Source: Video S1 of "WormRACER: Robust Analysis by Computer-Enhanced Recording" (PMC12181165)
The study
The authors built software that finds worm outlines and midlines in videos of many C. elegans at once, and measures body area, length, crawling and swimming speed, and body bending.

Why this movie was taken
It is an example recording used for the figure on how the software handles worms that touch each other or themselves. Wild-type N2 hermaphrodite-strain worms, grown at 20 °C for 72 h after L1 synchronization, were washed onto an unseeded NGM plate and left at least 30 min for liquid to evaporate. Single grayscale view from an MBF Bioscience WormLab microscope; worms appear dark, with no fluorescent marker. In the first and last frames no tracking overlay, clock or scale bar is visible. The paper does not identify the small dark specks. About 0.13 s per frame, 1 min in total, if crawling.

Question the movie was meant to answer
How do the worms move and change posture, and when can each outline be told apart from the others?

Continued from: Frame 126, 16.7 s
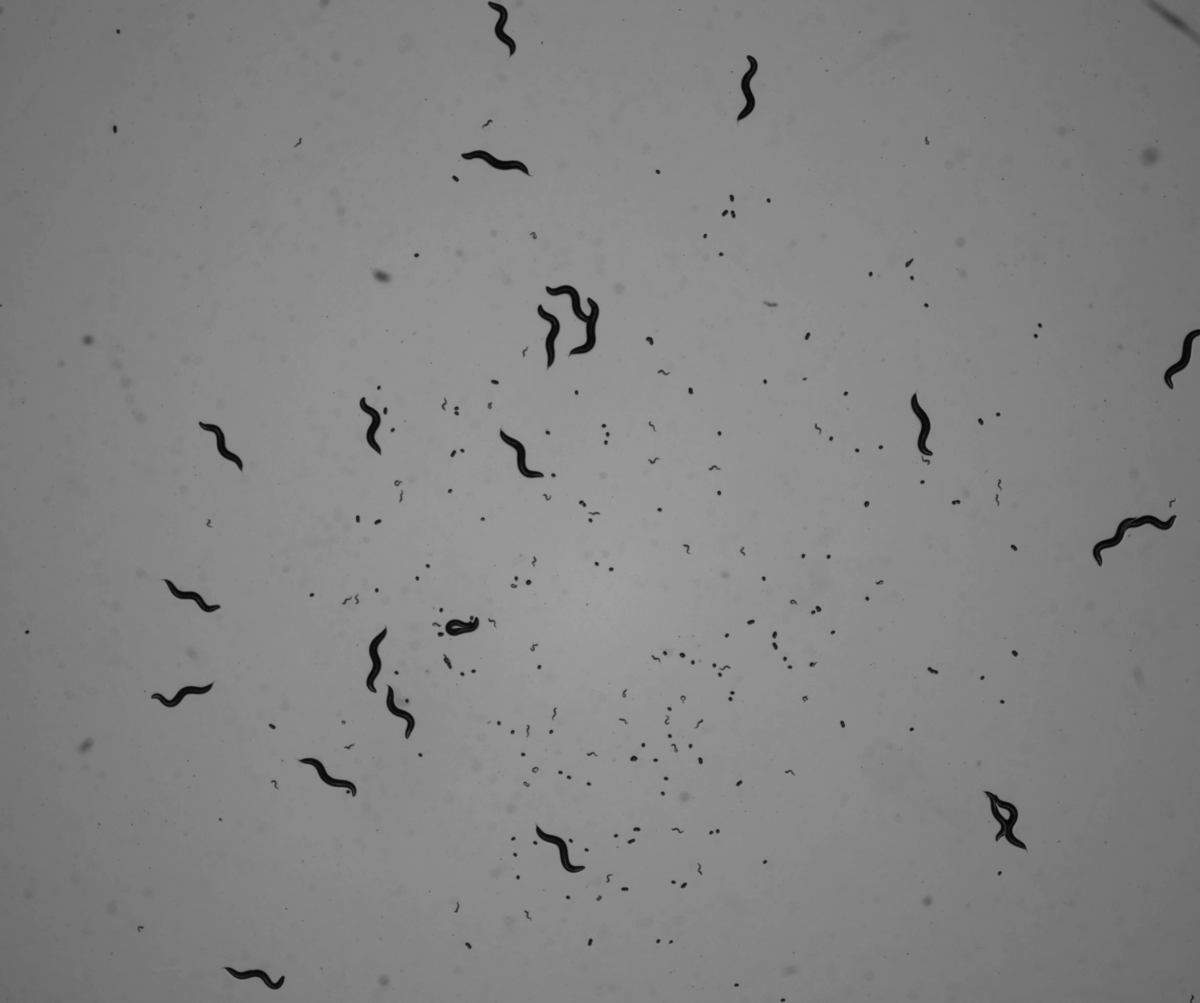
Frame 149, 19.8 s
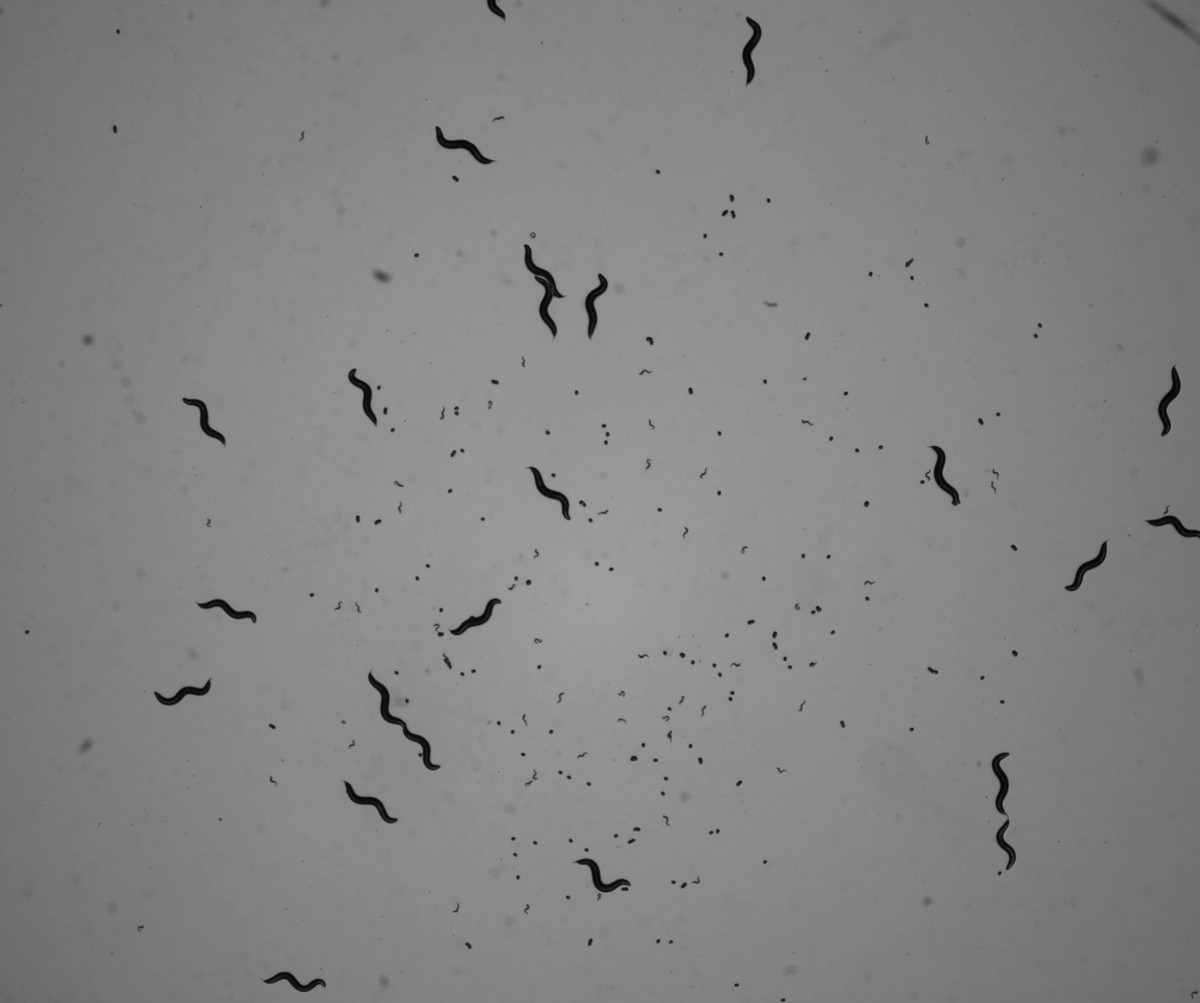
The adult that folded into a hairpin opens out, completing its omega turn: from about 17.8 s its head drives away from the bend while the bend stays almost fixed on the agar and the body slides round it. By 19.8 s only a small fold remains at the rear. It leaves roughly opposite to its heading before the reversal, so backing and turning together have reversed its course. Alternating contraction has presumably replaced the one-sided contraction.

Forward crawling also resolves the other contacts. The intertwined pair slides through until only their tails nearly touch, without visible reversal, so their outlines become readable again. The far-right pair parts by about 18.7 s. In the upper trio, the third adult draws its rear off the leader but crosses the follower's front, exchanging contacts; by 19.8 s the follower's head lies along its flank.

Left of the turning adult, a second follower catches its leader again and overlaps its tail. One far-left adult hardly advances although its posture changes, probably a pause.

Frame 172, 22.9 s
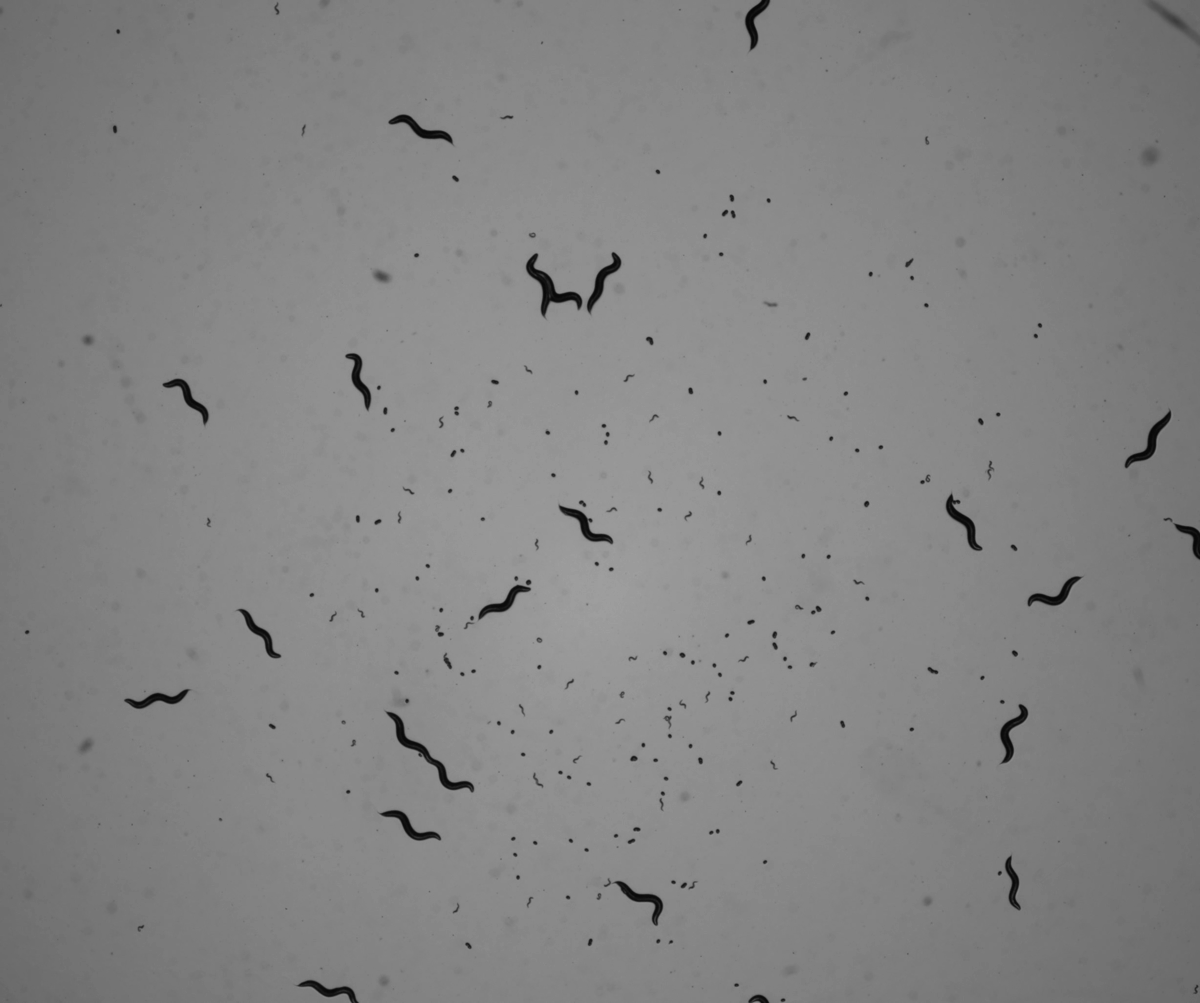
An adult in contact now backs up. In the upper trio, the former third adult, with the follower's head lying along its flank, stops at about 20.5–21 s and reverses: its thin tail slides back out along its track by about 0.4 of a body length by 22.9 s while its head withdraws beside the follower. The tail now reaches toward the former leader's rear, leaving a narrow gap and a Y-shaped outline. Touch near the front could have triggered the reversal, as gentle head touch does in other work, but a spontaneous one would look the same.

Elsewhere forward crawling dominates, with no new coil. The adult that completed its omega turn straightens its remaining rear fold by about 21.4 s and advances roughly half a body length head first.

The second follower's contact with its leader is intermittent: they separate by 20.8 s, meet again by about 21.8 s and are joined nearly end to end at 22.9 s. Their speeds are similar, so head swings probably help make and break contact. The former head-on pair crawl apart, leaving two clear outlines. The far-left adults all advance, so the earlier pause was temporary.

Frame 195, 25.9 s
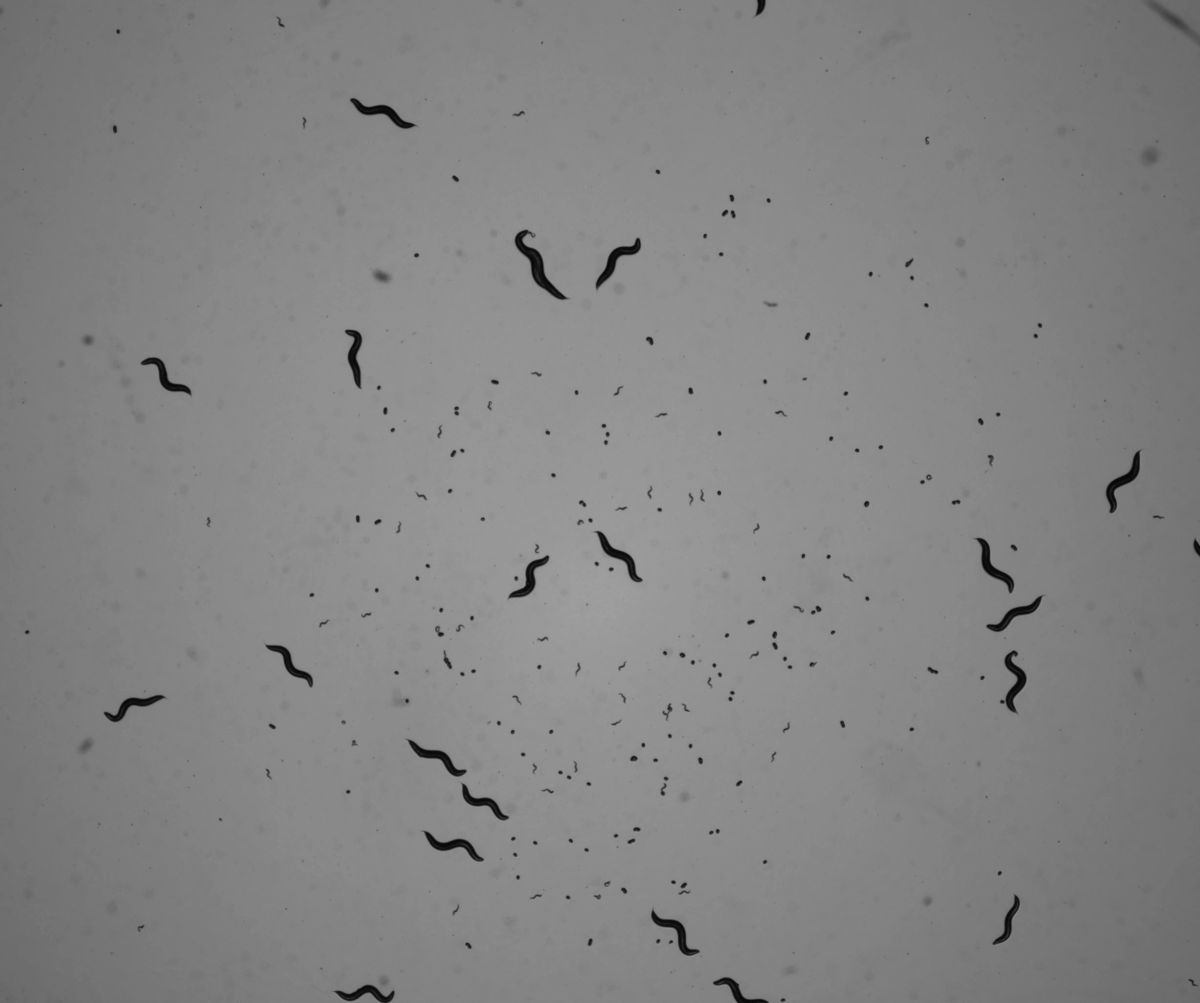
The adult that backed up in the upper group resumes forward crawling, and this produces the hardest contact to read so far. Its tapered tail stays almost still until about 24.9 s, then is drawn in as the animal moves forward beside the former follower, which had kept advancing. By 25.9 s the two lie side by side with both tails trailing and resemble one thick worm with a hooked front. The reversal therefore brought two similar headings into parallel overlap. The former leader crawls clear.

The second follower and its leader separate by 23.9 s and are almost touching again by 25.4 s, consistent with small differences in speed and head swing.

To the right, three adults converge from different headings, leaving narrow gaps. The lowest deepens its bends at about 23.4–23.9 s, then keeps travelling upward in a compressed S without closing a loop. This is probably stronger alternating contraction or steering, rather than an omega turn.

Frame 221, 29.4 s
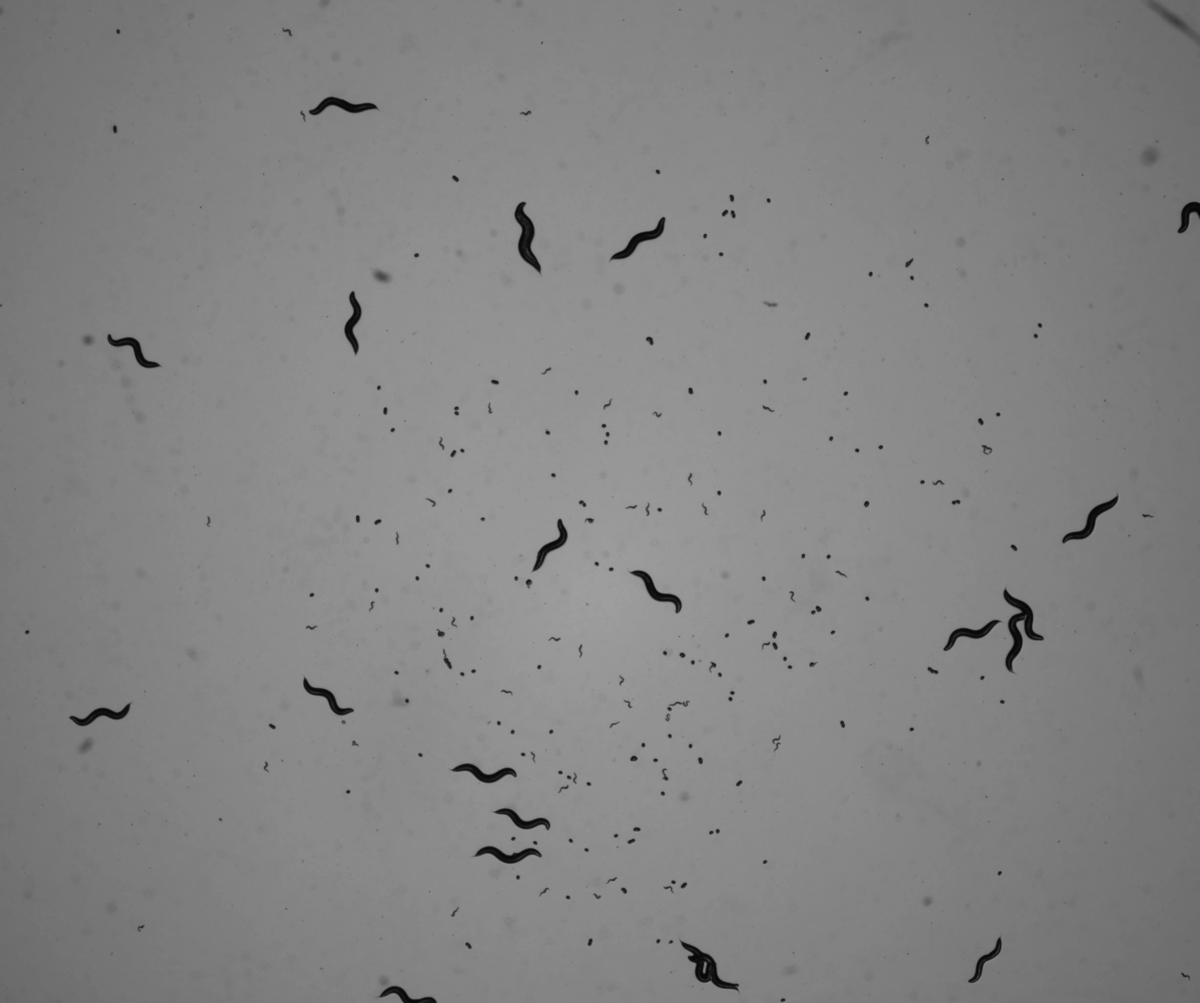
Steady forward crawling makes and changes contacts without any new clear omega turn. The side-by-side pair in the upper group loses its hooked end by about 27.1 s and travels less than half a body length, bends matched, resembling one thick worm. Both thin tails trail and both blunter fronts lead, so the two crawl forward together. In other work, closely packed nematodes can synchronise their gaits by physical obstruction, and that may apply here.

At right, the converging trio joins by about 27.1–27.7 s. The middle adult keeps crawling left and is barely clear by 29.4 s, while the other two slide into head-to-head overlap. Near the lower edge, two oppositely headed adults meet at about 27.3 s and become intertwined around small gaps, again without obvious reversal.

The second follower and its leader separate instead, though a third adult draws alongside the leader. One central adult uncovers a stationary egg-like speck as it moves off; it was already there when the movie began, so this is not a laying event.

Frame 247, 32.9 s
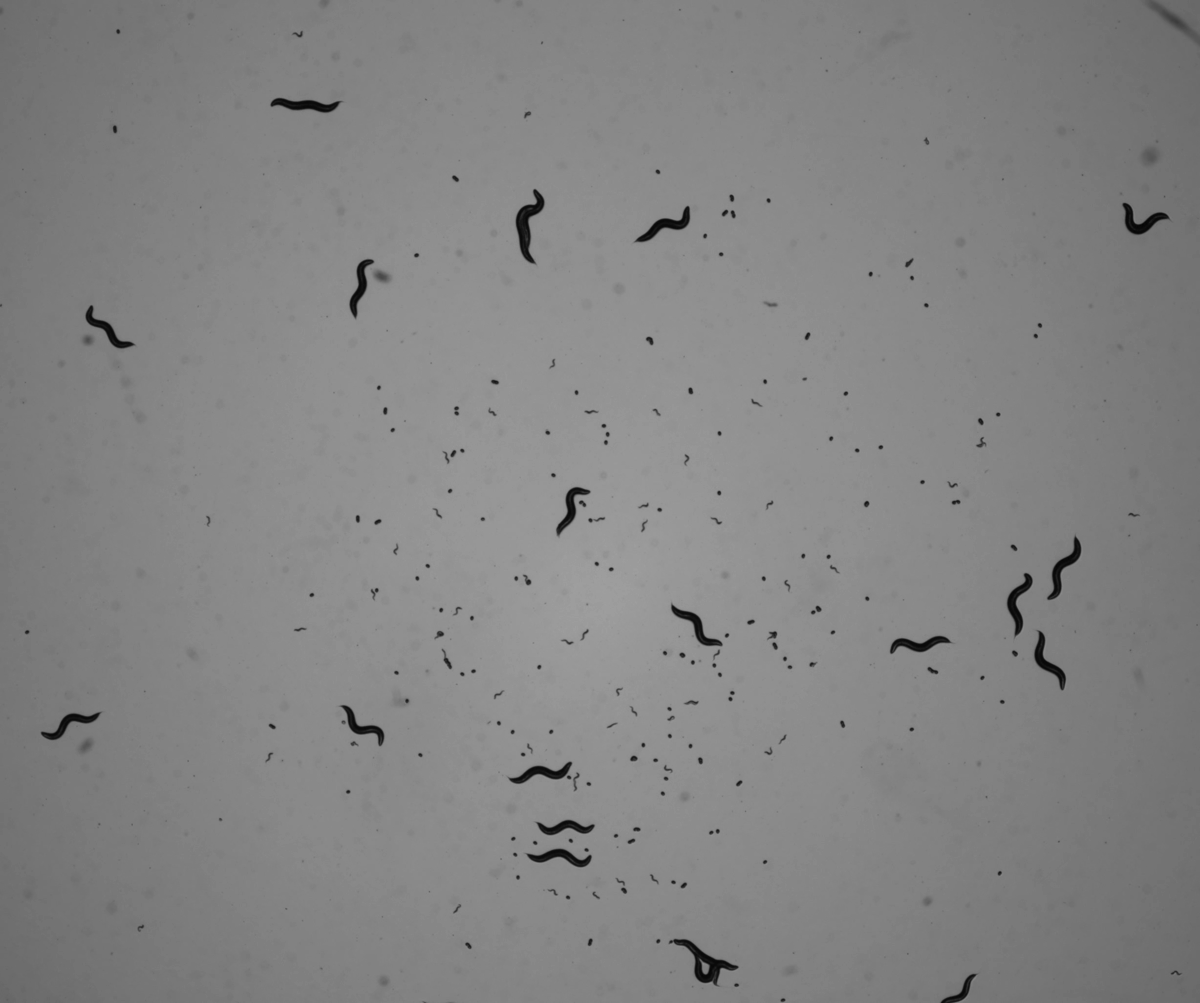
Locomotion alone again resolves most contacts. At right, the head-to-head pair keep their body waves going, slide past each other in opposite directions and are separate by about 32.3 s, with no visible reversal. A fourth adult descends from above as one of them climbs, and only a narrow gap divides them; the earlier third member has crawled well clear.

Two contacts persist. The side-by-side pair in the upper group still bends as one thick body, yet advances less than a quarter of its length while neighbours cover half or more. Their bodies may be hindering each other or working against each other. The intertwined pair near the lower edge stays in place, with one body fairly straight and a small loop beside it, so one animal is possibly turning sharply.

The follower, leader and third adult crawl in parallel without touching. The two lower adults show similar bends across a gap, so matching posture does not prove contact coordination. The adult newly arrived at far right deepens a midbody bend, probably steering.

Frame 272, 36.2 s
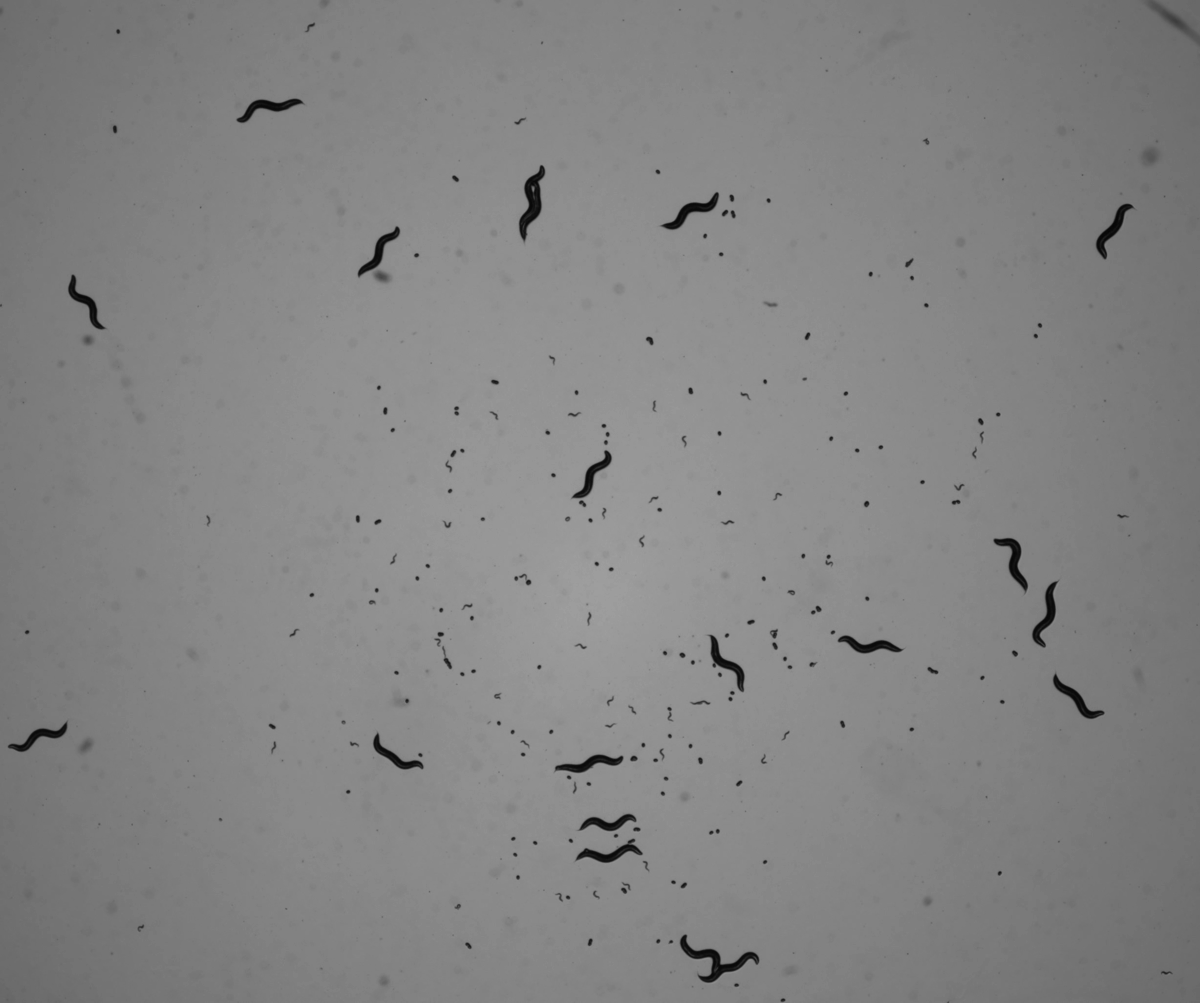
The adult at far right swings its body round in a sharp turn, more than the ordinary steering I suggested earlier. Its V becomes an arch by about 34.5 s with the ends apart, then opens into a shallow S by 36.2 s, with the leading end now heading down-left. It makes the turn while still moving forward, with no reversal before it. Stronger contraction along one side, then renewed alternation, would explain this, and without self-contact the outline stays readable.

At right, another adult bunches into a deep S at about 33.4–34.5 s but keeps moving forward, then extends with its front hooked left. The descending adult passes it without visible contact.

The side-by-side pair in the upper group advances about a third of a body length. Its upper end forks into two blunt fronts by 34.5 s and a small gap opens between them by 36.2 s: the heads swing independently while the rear bodies stay matched, so coordination is incomplete. Near the lower edge, the pair's small loop opens from about 35.7 s, but the bodies stay joined, so I cannot tell whether one animal was turning or they were merely crossed.

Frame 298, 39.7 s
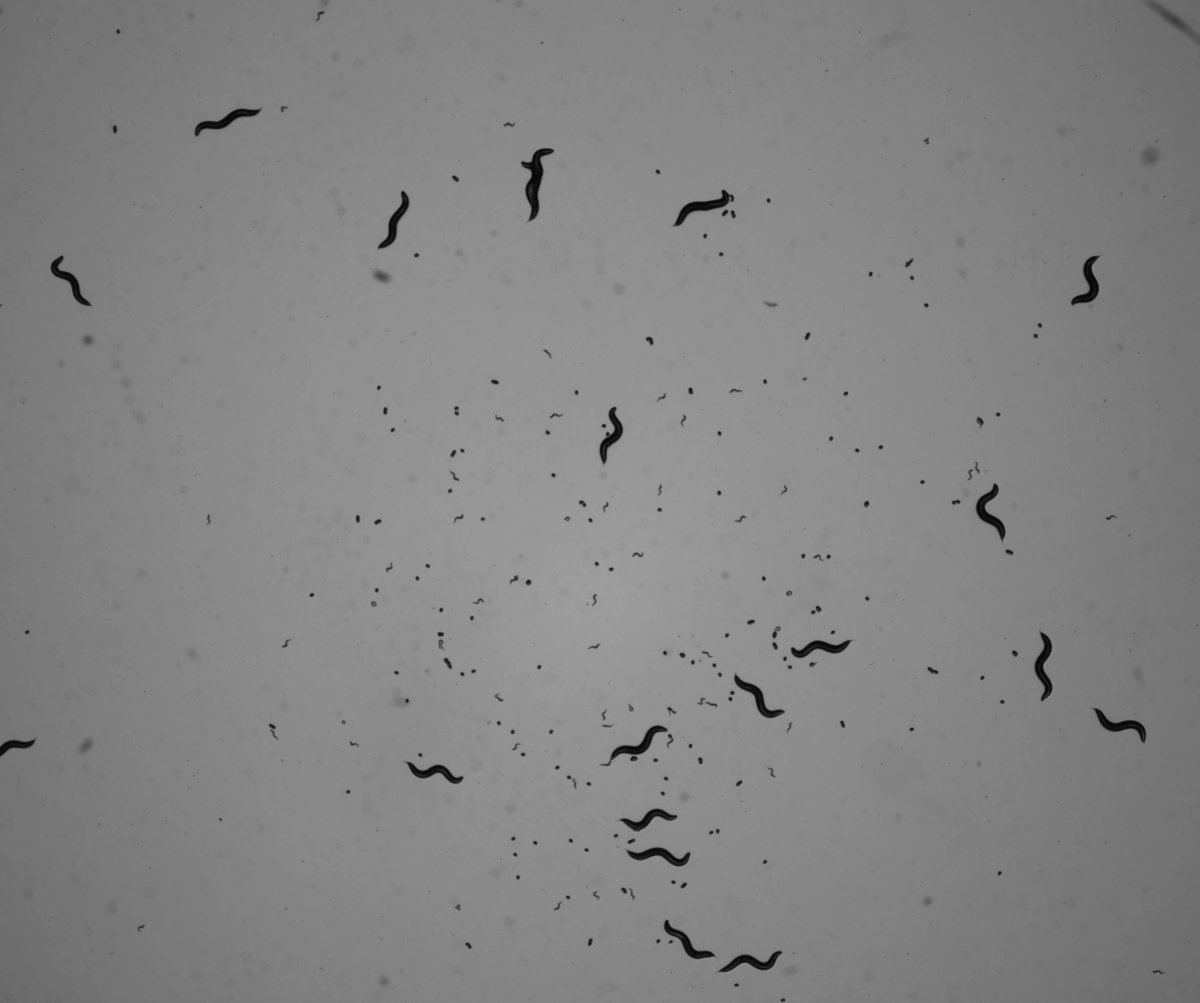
Continued crawling pulls the intertwined pair near the lower edge apart. Their loop disappears by about 37.4 s, the bodies are joined only end to end by about 38.5 s, and a narrow gap separates them by 39.7 s as they head away from each other. This favours simple crossing over the sharp turn I considered earlier.

The upper side-by-side pair has not yet parted. Its small gap closes as the bodies advance about 0.3 of a length, then the two heads splay at the top by 39.7 s. One may be steering away, but the rear bodies stay together.

The two parallel lower adults keep similar speeds but lose their matching bends, so without contact their rhythms are probably independent. One upper adult almost stops between about 37 and 39.5 s with one end among several specks, a pause or perhaps a response to them. At right, an adult deepens its midbody bend while still advancing; its departing tail uncovers a speck that already lay there and that its body has nudged by about a tenth of a body length, so this is not a laid egg.

